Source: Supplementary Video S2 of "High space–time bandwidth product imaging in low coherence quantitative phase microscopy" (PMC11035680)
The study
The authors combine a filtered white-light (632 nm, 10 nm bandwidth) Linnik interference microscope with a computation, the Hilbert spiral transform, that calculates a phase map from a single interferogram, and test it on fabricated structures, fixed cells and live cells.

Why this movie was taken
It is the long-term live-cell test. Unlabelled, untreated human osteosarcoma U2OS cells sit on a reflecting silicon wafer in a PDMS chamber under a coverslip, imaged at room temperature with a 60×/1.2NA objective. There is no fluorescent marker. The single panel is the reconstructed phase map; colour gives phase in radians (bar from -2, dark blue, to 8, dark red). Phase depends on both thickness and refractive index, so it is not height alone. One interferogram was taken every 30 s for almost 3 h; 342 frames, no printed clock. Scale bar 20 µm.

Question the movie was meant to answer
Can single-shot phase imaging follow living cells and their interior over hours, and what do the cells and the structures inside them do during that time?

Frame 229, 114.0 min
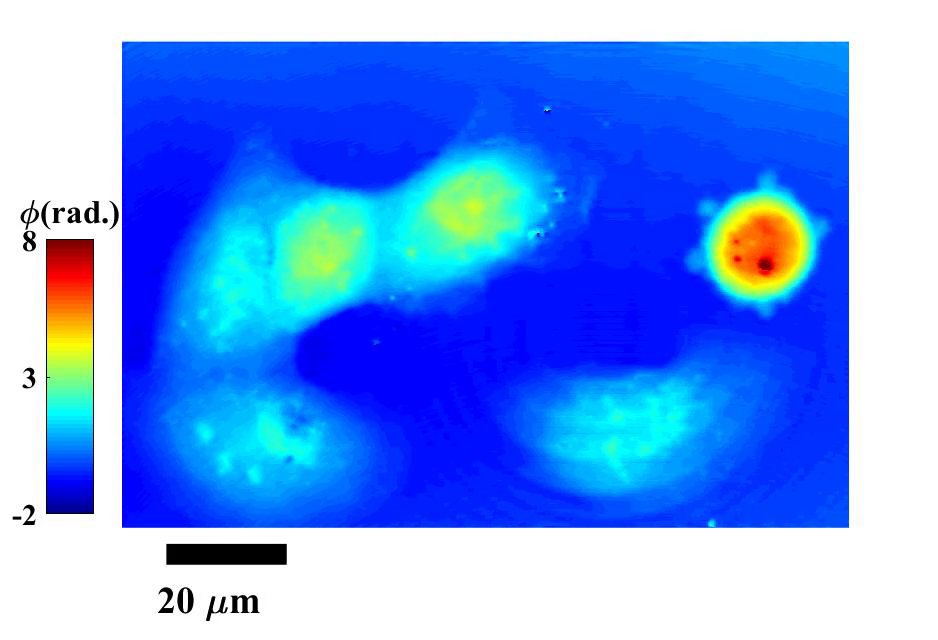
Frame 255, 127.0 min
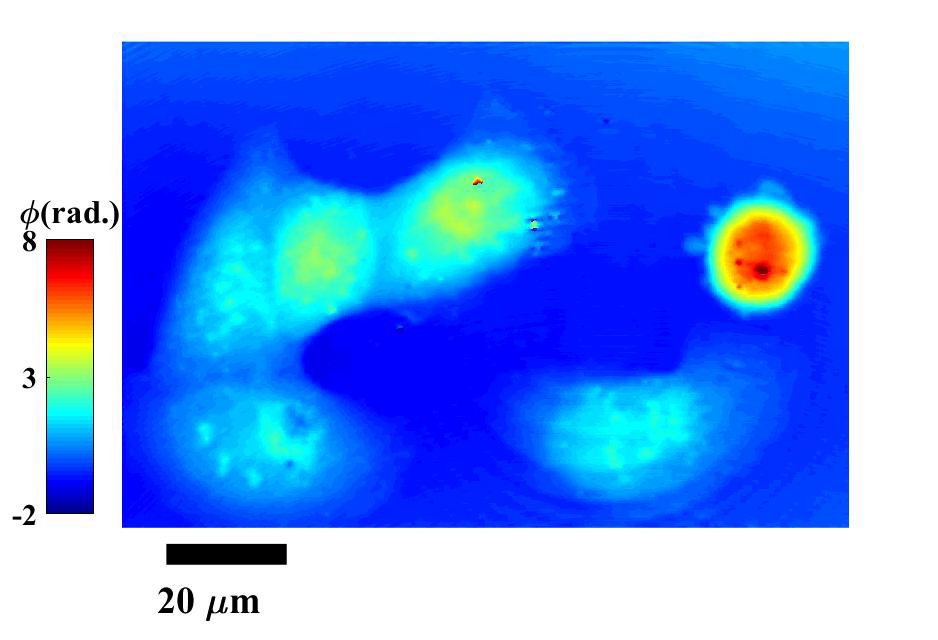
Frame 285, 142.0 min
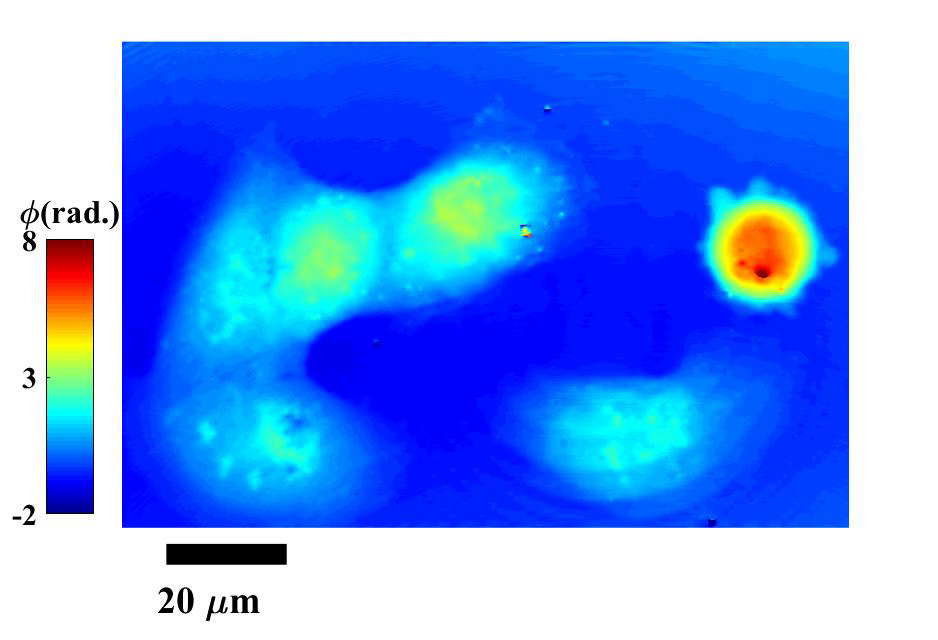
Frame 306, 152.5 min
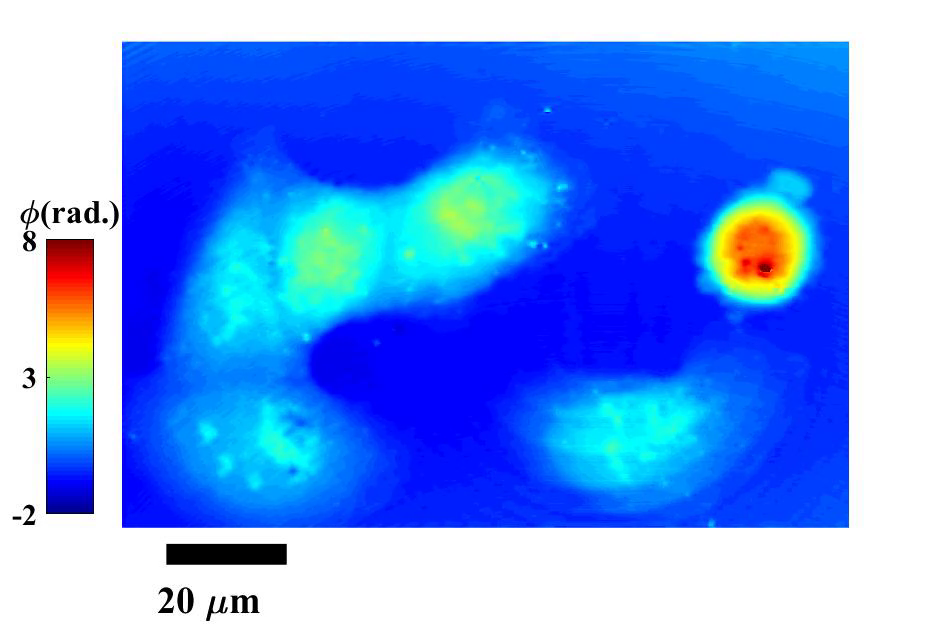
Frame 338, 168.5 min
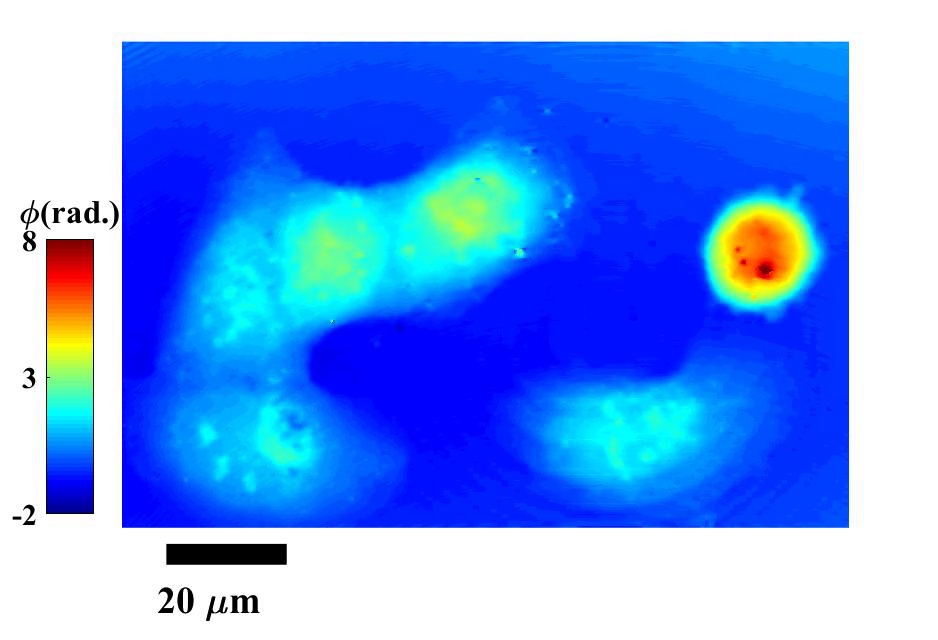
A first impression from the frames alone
A bright edge granule travels one way along the cell margin in bursts separated by long pauses. Seen: the brightest granule at this margin moves about 5.5 µm between 97.5 and 101 min, 3 µm between 146.5 and 149.5 min, and 4 µm between 153.5 and 155.5 min. Each move goes the same way round the edge, from the right margin toward the lower margin, and it rests for tens of minutes in between. A nearby granule barely moves during one of the bursts. Established: retrograde actin flow mainly carries material inward, and continuous microtubule motor runs are usually much faster than the average here of about 1.6 µm/min. Inference: a lateral actin or ruffle wave, or short motor runs on microtubules curving along the edge, fits better than simple inward flow. Slow average speed does not exclude motors, because 30 s sampling and room temperature could hide brief runs. Identity is uncertain across the pauses.

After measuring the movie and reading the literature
A cell-edge granule hops, rests, and sometimes reverses
One large granule near the edge of a living bone-cancer cell really does rest and then hop several micrometres, but one of its four large hops goes outward and it sometimes creeps back, so it is not on a one-way trip, and this looks like ordinary stop-and-go cargo transport.

The tests that would settle the mechanism, namely microtubule, actin or organelle labels, inhibitors and 1-2 s sampling, do not exist in this material. What follows is one granule, in one cell, in one recording.

A spread U2OS cell carries small granules in its thin right margin. The first reader saw the brightest move in bursts, always the same way round the edge. I tracked it in the raw interferograms of the same run (Video S1), because phase reconstruction breaks up around strong scatterers.

The hops are real. With fringes removed, one spot is larger than its neighbours. It moved 6.0 µm at 97.5-101 min, 2.3 µm at 147-148.5 min and 4.4 µm at 153.5-155.5 min. Fringe shifts were under half a pixel at those steps and the cell body moved at most 0.14 µm.

The one-way claim fails. Four events exceed 2 µm in 3 min. Three go mainly clockwise; the one the reader missed, at 143.5-145.5 min, goes 3.5 µm outward and slightly back. The granule also creeps backward at several times, including about 1.6 µm of arc after the last burst. Other margin granules late in the movie share no direction (56 tracks). Earlier shared clockwise drift coincides with movement of the whole cell. Only one pause lasts tens of minutes, and it contains drift and a small hop; later pauses last minutes.

The reader offered a wave or short motor runs. Of 24 neighbour segments tracked within 7 µm during the four large hops, none moved more than 1 µm along with the granule; two moved about 1.6 µm the other way. In the last burst two neighbours 2-2.4 µm away stood still. This favours transport of one cargo over a wave carrying the margin. Against my reading, a smaller granule may have moved clockwise just before the first burst, bursts spread over several frames, and the granule's net path over 73 min is clockwise by about 11 µm with only about 1.1 µm of body motion. Identity across dim frames is likely, not certain, and a particle outside the cell is not excluded. Motors, tracks and organelle type remain untested.

The source paper says only that subcellular activity can be observed; Fig. 6, sampled every 20 min, misses the hops, and the supplement adds legends and simulations. The nearest opened paper, PMC10645962, already documents runs, pauses and turn-backs of unlabelled cargos at far higher time resolution; PMC12937800 and PMC9845747 describe the same stop-and-go pattern. What is left is a slow, well-visible example of a familiar behaviour.

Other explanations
1. Lateral actin or ruffle wave carrying the granule (one of the reader's two options): about 10%. For: bursts are slow and last 1.5-3.5 min; one smaller granule may have moved clockwise just before burst 1. Against: 0 of 24 neighbour segments moved >1 µm with it; 1 of 4 large hops goes outward.
2. Granule outside the cell or loosely attached debris: about 10%. For: it lies up to about 2.8 µm beyond the 0.9 rad contour after phase 292, though thin lamella extends past that contour. Against: long rests and a path that follows the edge.
3. Identity swap making at least one burst: about 10%. For: dim gaps and tracker swaps. Against: intermediate positions are seen within all 4 hops (a check for the first three, a check for the last); the first step of burst 1 (2.5 µm in 30 s) is the weakest link.
4. Retrograde actin flow: about 3%. It could give slow inward drift, not outward or tangential hops.
5. Fringe, unwrapping, drift or rotation artefact: about 2%. Fringe shifts ≤0.45 px, body shift ≤0.14 µm per hop. Cell motion does explain the earlier shared drift (19 clockwise against 3 counter-clockwise moves >1 µm, raw frames >60; body centroid moved about 25 px right and 30 px down by frame 181).

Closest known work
NEAREST: PMC10645962 (opened), label-free interferometric scattering tracking of unlabelled cargos. Same: interferometric contrast without label, directional runs broken by pauses, direction changes, U-turns and jams. Differs: 50 Hz, many cargos, resolved speeds 0.45-0.53 µm/s. Left as new here: only a slow, 30 s-sampled example over 73 min in one U2OS margin, partly along the edge.
PMC12937800 (opened): pause-and-run of labelled vesicles, pauses up to 80% of travel time; differs by fluorescence, sub-second sampling and motor perturbation.
PMC9845747 (opened): review; endosome movement is stop-and-go, and peripheral endosomes move bidirectionally on microtubules; no edge-parallel case in the passages read.
PMC10662051 (abstract only): vesicles with dynein and kinesin reverse without regulators, in vitro.
PMC10582609 (abstract only): intermittent hopping of lipid droplets, fluorescent.
My 6 searches (titles and abstracts only) returned no report of one-way circumferential granule travel.

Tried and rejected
Unconstrained Viterbi tracking jumped to neighbours in dim frames; replaced by waypoint-guided centroids, so the track depends partly on my eye. Threshold segmentation failed as a cell frame late in the movie (area 7902 to 1396 px); replaced by texture registration (error 0.27-0.63, moderate). Fringe jumps: rejected. Duplicate frames: none in the phase movie. Shared margin flow: rejected for the 4 large hops and for the late movie as a whole. Video S3 as control: unsuitable. A check and the plot in a check failed on code errors; a check's numbers were printed before the error.

